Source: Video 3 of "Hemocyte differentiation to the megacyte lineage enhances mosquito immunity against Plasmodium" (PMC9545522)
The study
The authors silence Cactus, a suppressor of Toll signalling, in adult female mosquitoes and examine hemocyte types, their behaviour, and responses to bacteria and Plasmodium. Granulocytes are hemocytes that adhere to glass; megacytes are a large granulocyte subtype.

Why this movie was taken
It is part of the basic description of live granulocytes in vitro. It shows a megacyte from a female mosquito, perfused out and placed on a glass surface, seen from above (XY). Companion videos show a side view and a regular granulocyte. Red: Vybrant CM-DiI, a lipophilic dye injected into the mosquito beforehand, which accumulates on intracellular vesicles (the caption says microvesicle staining). Green: CellMask, plasma membrane. Confocal imaging, one time point every 5 min for 1 h; printed clock 00:00:00 to 01:00:00. Scale bar 10 µm. The caption names no dsRNA treatment, and does not identify the smaller objects around the cell. The file has more distinct frames than 5 min intervals would give; the reason is unclear.

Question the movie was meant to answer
How do the shape, size and internal distribution of label of a megacyte behave over time on glass?

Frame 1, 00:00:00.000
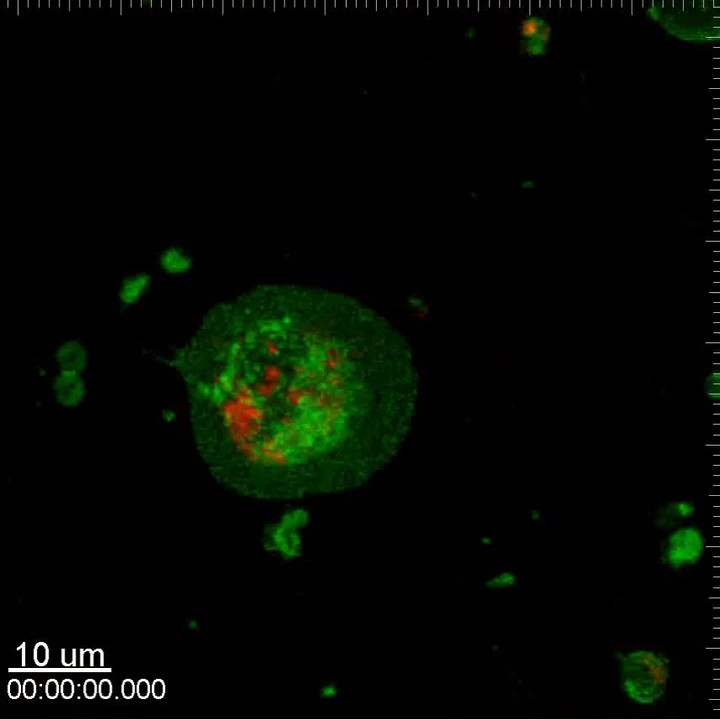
Granulocytes are the adhesive, phagocytic blood cells of the mosquito, and the megacyte filmed here is their large form. On a hard surface such cells normally flatten: actin polymerization pushes out a thin lamella while integrin-type adhesions hold it down, and the nucleus and most organelles stay in the thicker centre. CellMask marks the plasma membrane and any membrane that has since been internalized. DiI, given in the living mosquito, marks vesicles that had taken up dye before the cell was perfused out. The movie asks whether this architecture holds, spreads or reorganizes over an hour on glass.

The megacyte is already attached and has begun to spread at time zero, about 22 µm across, so the earliest contact has been missed. A broad, faint, nearly circular lamella surrounds a body of roughly 15 µm that is rich in CellMask and lies off-centre, leaving the lamella widest on the opposite side. The body is probably still tall: in the companion side view, a megacyte at the same clock time is a dome about 11 µm high on a thin skirt. The smooth outline suggests spreading without a strong direction of travel, though one short, pointed process, perhaps a filopodium or retraction fibre, extends from the narrow side. DiI vesicles are confined to the body, with the largest cluster at its edge on that same side; the darker patches among them could be vacuoles or part of the nucleus. The small membrane-positive objects nearby, some carrying DiI, may be smaller cells or fragments.

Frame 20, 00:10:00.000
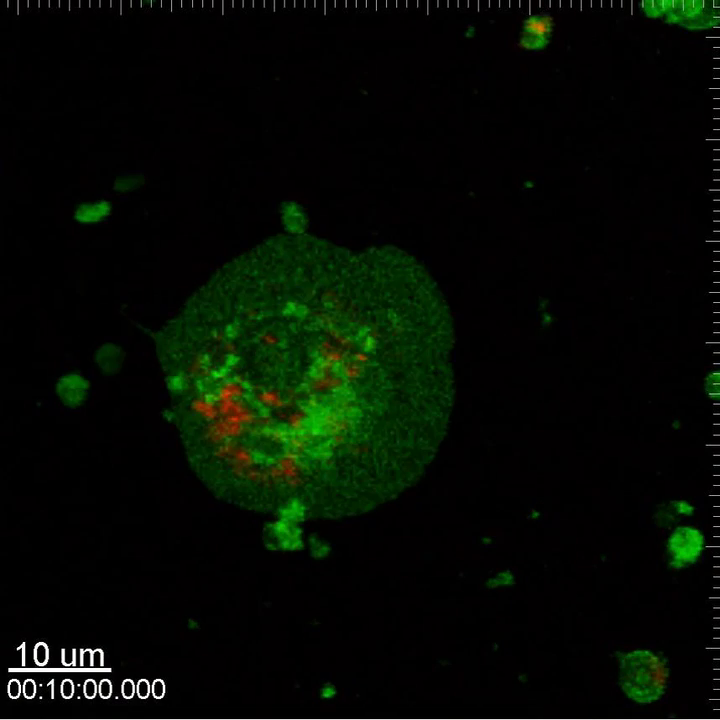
The megacyte is actively spreading: its diameter grows from about 22 to 26 µm in the first 5 min and to over 28 µm by 10 min, so its footprint increases by roughly 70%. Other cells also begin with a fast phase of this length, driven by actin polymerization (fibroblasts, PMC6310885), and that with new adhesions probably advances this lamella. The edge moves farthest, up to 6 µm, on the sides away from the main DiI cluster, against about 2 µm beside it, and two lobes separated by a shallow notch suggest local differences in protrusion or adhesion. The pointed process persists as an anchored corner.

The body loosens as the lamella grows, and probably flattens: in the companion side view, a megacyte drops from about 11 to 6 µm in height over the same first 5 min. DiI vesicles separate into scattered patches over a wider area, yet stay in the body; because the lamella expands mostly elsewhere, their pool comes to lie farther off the cell's middle. They and the CellMask-rich membranes now border a dark, round area about 7 µm across, probably the nucleus, while a smaller dark area may be a vacuole. Unfolding surface membrane could supply the extra area, though added internal membrane is also possible. The edge now meets small neighbouring objects, and a membrane-rich clump at the lower margin shifts about 1 µm toward the cell on contact, but no uptake is visible.

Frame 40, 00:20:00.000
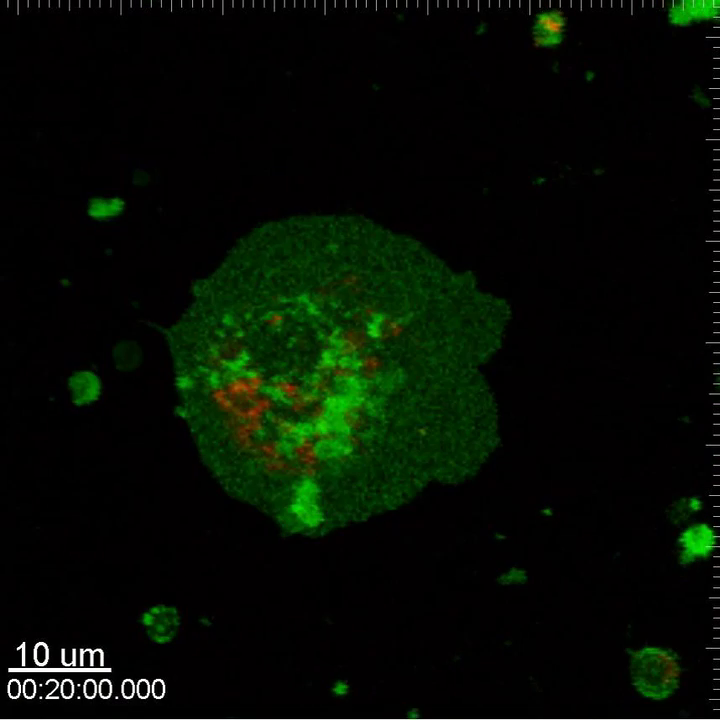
The megacyte keeps spreading, but more slowly and more one-sidedly: its footprint grows by about a fifth, to roughly 33 by 31 µm, against about 70% in the previous 10 min. Judged against neighbouring objects, the edge near the main DiI cluster and its anchored process hardly moves, while the opposite edge advances 3-4 µm, mostly after 15 min. That front breaks into lobes with a deep notch between them, and the earlier notch fills in. No part of the edge measurably falls back from one time point to the next, so the new notch marks a place where protrusion lags. Local bursts of actin assembly between stalled or strongly adherent sites probably cause this.

DiI vesicles keep nearly the same span around the presumed nucleus, so the new lamella still forms largely without them; one tiny DiI-positive spot in the lamella from 15 min is an exception. Cell spreading outpaces any dispersal of this pool.

The membrane-rich clump that touched the lower margin now lies within the cell's outline. The margin first advances more than 1 µm past it by 15 min; then, with the margin still, the clump itself travels about 1.5 µm inward by 20 min. The cell is therefore already carrying it, either on its surface or in a phagosome, and this top view cannot show whether membrane has closed around it.

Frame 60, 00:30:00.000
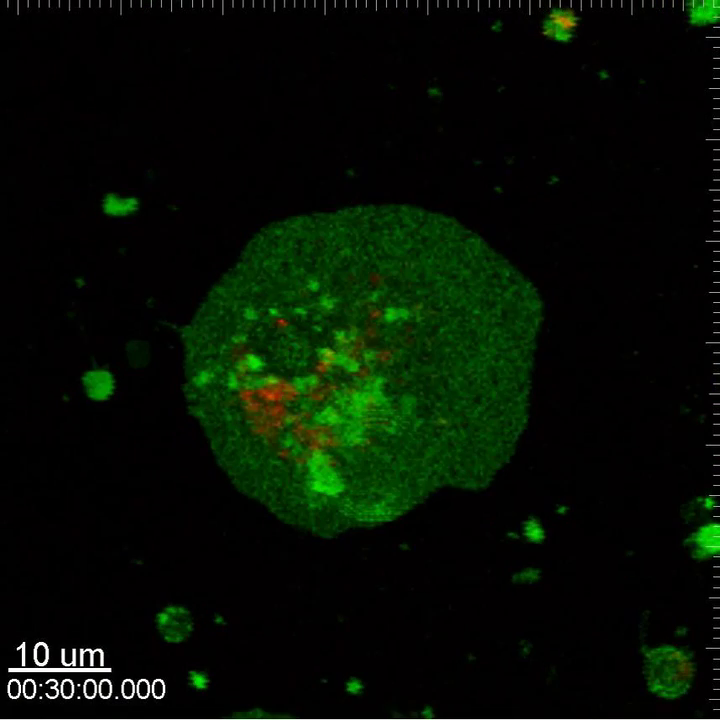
The megacyte's spreading is slowing toward a plateau, and its front is evening out. The footprint gains only about 10-15%, to roughly 35 by 32 µm. Nearly all the advance is again opposite the main DiI cluster, mostly by 25 min, and it is greatest where the deep notch fills in (3-4 µm), as expected if protrusion there had only lagged. Relative to neighbours, the anchored side and lower margin barely move. Rising membrane tension or a shrinking membrane reserve could limit further spreading.

DiI vesicles draw together again beside the presumed nucleus: the scatter gained in the first 10 min is largely undone by 30 min. With growth all on the far side, this pool now lies about 8 µm from the cell's middle, so it is perinuclear rather than central. A larger DiI- and CellMask-positive patch appears over the lamella at 25 min and is gone by 30, more like a passing fragment than a vesicle leaving the pool; the tiny DiI spot seen earlier persists. CellMask-rich membranes look more broken up, although a shift in focus could contribute.

The clump at the lower margin keeps moving inward, about 1 µm by 25 min and another 1.5 µm by 30, while that margin stays put. Near 0.25 µm/min, this is a steady transport that fits retrograde actin flow beneath a surface particle or movement of a phagosome. This view cannot separate the two.

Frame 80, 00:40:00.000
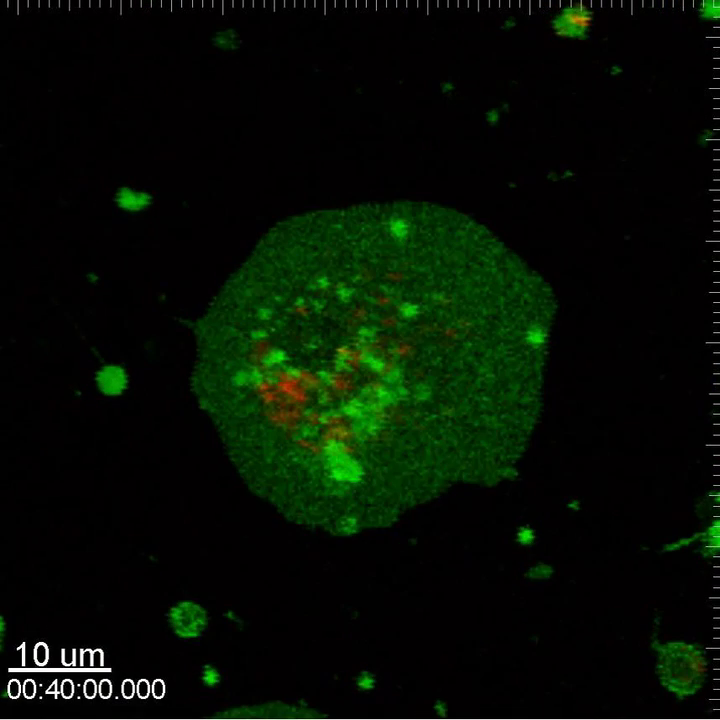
The megacyte has essentially reached its spreading plateau. After drift is discounted against neighbouring objects, its margin moves about half a micron or less almost everywhere, and the footprint stays near 35 by 32 µm. The shallow lower notch and anchored pointed process also persist; a small tag 2-3 µm long projects beside that notch at 40 min only, either a brief protrusion or an attached particle. Protrusion is now probably balanced by retrograde flow, membrane tension and adhesion; a stable edge need not mean actin is idle.

Internally, the DiI cluster and presumed nucleus keep their arrangement, and the DiI pool shifts by roughly 0.5-1 µm toward the broad lamella. The vesicles therefore stay perinuclear but begin to move back toward the cell's middle now that expansion has stopped. The carried clump moves only about 1 µm, little more than the body itself, so its inward transport has largely ended at the organelle-rich zone. Either retrograde flow or a phagosome still fits.

A new CellMask-positive spot appears near the upper margin by 35 min and moves about 1 µm inward by 40 min, when another appears near the leading side. They may be settled particles, as new ones also appear on bare glass, but internal vesicles are possible.

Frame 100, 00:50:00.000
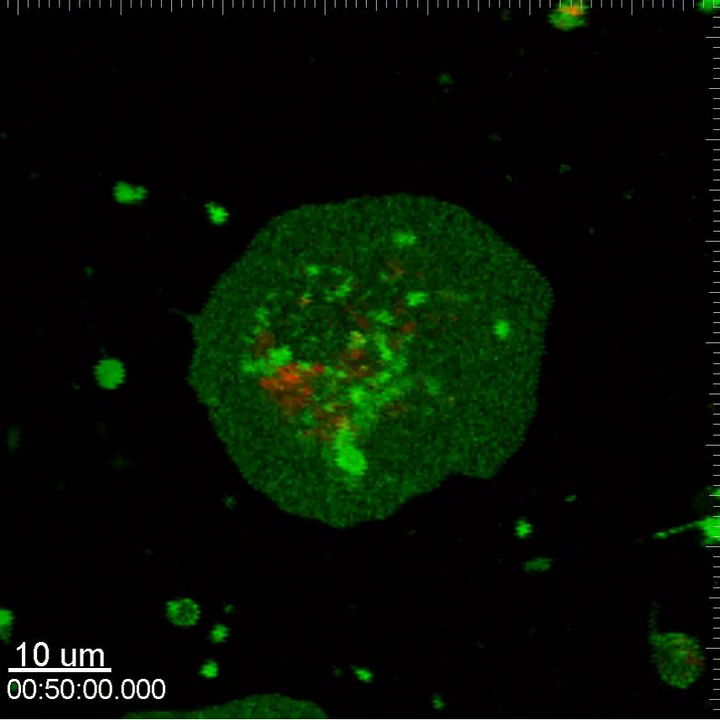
The megacyte holds its plateau, but material keeps moving inward across its lamella. After drift is discounted, the footprint stays near 35 by 32 µm; the small tag beside the lower notch is gone by 45 min, leaving the margin where it was before the tag appeared. The CellMask-positive spot on the leading side travels about 3 µm toward the body, faster in the first 5 min than in the second, and the upper one nearly 2 µm at a steady pace. A fainter spot at the lower margin moves 2-3 µm by 45 min, then can no longer be told from the clump.

This convergence from several sides shows that the spots are coupled to the cell, not simply stuck to the glass. At roughly 0.2-0.5 µm/min, retrograde actin flow balanced by assembly at the edge is a good fit, since flow in other spreading cells ranges from 0.05 to 2.5 µm/min in the lamella (PMC2535565); inward-moving endocytic vesicles remain possible.

The DiI cluster, presumed nucleus and clump shift by only about 1 µm or less, so inward traffic appears to slow at the organelle-rich centre. A particle beside the anchored process at 45 min is gone by 50, with no visible uptake.

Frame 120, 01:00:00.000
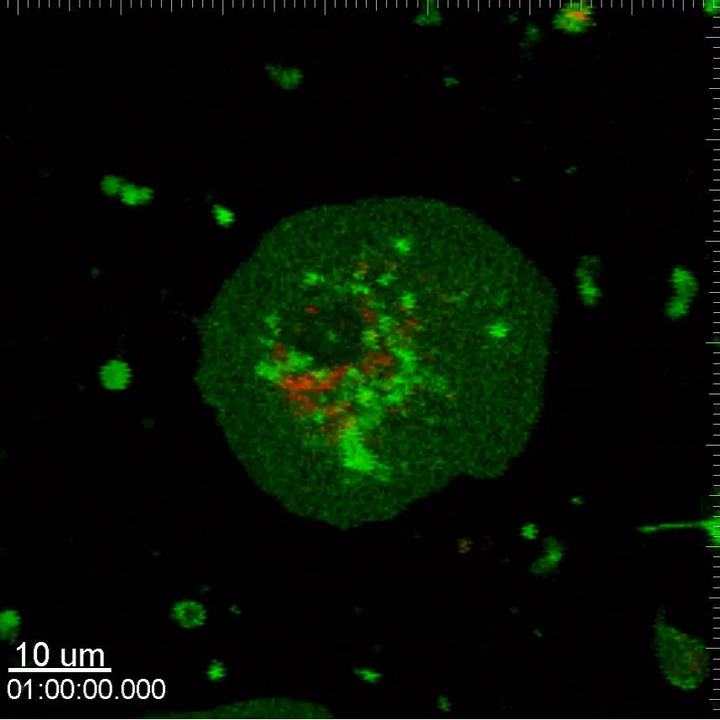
The megacyte ends the hour in a near steady state, its area roughly 2.2 times that at time zero. After drift is discounted, the margin moves only about 0.4 µm or less around the cell and the lower notch persists. The pointed process thins to a small nub with a faint, broken CellMask thread, probably a retraction fibre that is being stretched or drawn in rather than fully released.

Inward transport slows: the CellMask-positive spots on the leading and upper sides each move only about 1 µm, or roughly 0.1 µm/min. In other spreading cells actin flow is slower in the inner lamella than near the edge (PMC2535565), which could explain this, although flow may be weakening throughout the cell. The lower clump barely moves.

The presumed nucleus becomes a clearer dark area with CellMask-rich membranes around it. The main DiI cluster shifts 1-2 µm and stretches along its border, while the DiI pool as a whole keeps the same spread and moves about 1 µm closer to the cell's middle. Continued flattening or transport along microtubules could do this, though focus may contribute. DiI vesicles thus stay perinuclear while the lamella remains nearly free of them. Nearby particles come and go without visible uptake.

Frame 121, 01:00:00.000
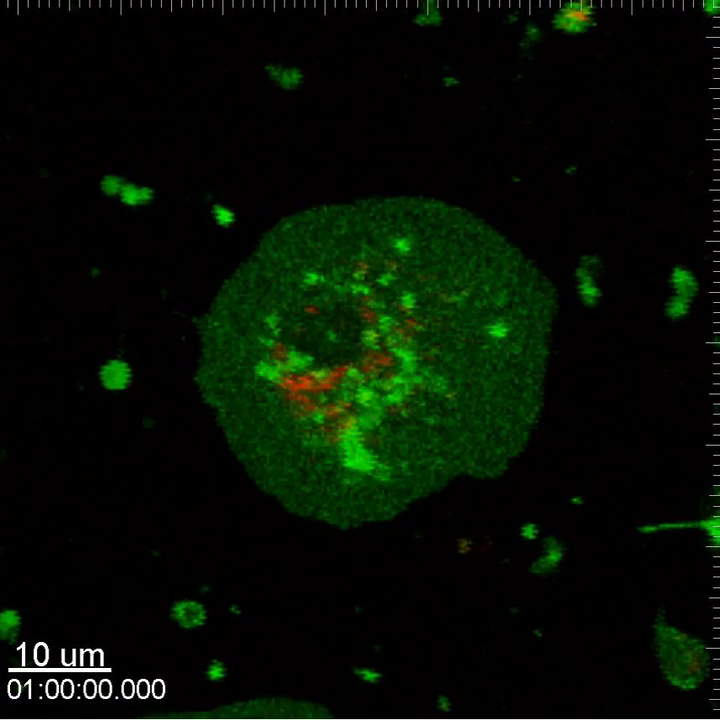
The megacyte shows no change here: both frames carry the same final time point and match, apart from trivial image noise. This is a repeated image, so its stillness is not further evidence of a steady state; the case for a plateau rests on the slowing seen from about 30 to 60 min.

Over the hour, this megacyte spread quickly and then stabilised as a broad, thin lamella. Its DiI vesicles loosened in the first 10 min, drew together again by 30 min and stayed around the presumed nucleus throughout. Spreading probably relied on actin and adhesion, largely uncoupled from this vesicle pool, but neither was labelled.

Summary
The megacyte is a large adhesive blood cell that flattens against glass by pushing out a thin lamella around a thicker, organelle-rich centre. Other spreading cells do this with actin and integrin-type adhesions; neither was labelled here. Already attached at 0 min and about 22 µm across, the cell widened to over 28 µm by 10 min, 33 by 31 µm by 20 min and 35 by 32 µm by 30 min, then held that footprint to 60 min. Total area rose about 2.2-fold. Growth became one-sided: the edge near the main DiI cluster advanced about 2 µm in the first 10 min and little after that, while the opposite edge advanced 8-11 µm through lobes and notches that later mostly smoothed out. DiI vesicles loosened early, drew together again by 30 min and stayed around a dark region, probably the nucleus, leaving the lamella nearly free of them. From about 15 min, a membrane-rich clump and then separate CellMask-positive spots moved inward, slowing near the centre. Transport therefore continued after the outline had stabilised.

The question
The movie answers this partly. Shape and size are clear for this cell: a compact disc at 0 min becomes a lobed, asymmetric sheet by 20 min and a broad, nearly stable one by 40-60 min. Label distribution is also clear in top view: DiI scatters modestly by 10 min, regathers by 30 min and remains perinuclear, while CellMask-rich membranes break into patches around the same region. This movie does not show height or volume, so the larger footprint alone cannot separate flattening from growth. The companion side view of a megacyte, possibly the same cell, supports flattening: height falls from about 11 to 6 µm in the first 5 min and to under 5 µm by 30 min as the base widens from 23 to 35 µm over the hour. The companion regular granulocyte spreads far less, from about 12 by 9 to 14 by 10 µm. Earliest attachment was missed, and one cell of each kind cannot establish what is typical.

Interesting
1. CellMask-positive spots converge from several sides at 0.1-0.5 µm/min while the edge is still. Retrograde actin flow carrying surface particles is likely (moderate confidence), and the rates lie within those measured in the lamella of other spreading cells (PMC2535565); endocytic vesicles could look similar. Test with a live actin marker, low-dose cytochalasin or latrunculin, and beads whose outside fluorescence can be quenched.

2. One-sided growth leaves the DiI pool about 8 µm from the cell's middle at 30 min; it then moves back to within 6 µm by 60 min although the outline is still. The main cluster's centre goes from about 5 to 9 µm from the nearest edge over the hour, partly because that edge moved out. Microtubule-based transport could centre these vesicles, or flattening could shift them passively (moderate confidence in the shift, low in the cause). Test with nuclear and tubulin labels, nocodazole and full z-stacks.

3. Small neighbours on the same glass do not form such lamellae; one DiI-bearing object carries a thin process by about 20 min and turns from round to teardrop-shaped by 60 min, and another, partly out of view, extends a thin process by 40 min. They may be other hemocytes with different adhesion, or fragments (low confidence). Test with nuclear stain, hemocyte-type markers and adhesion assays.

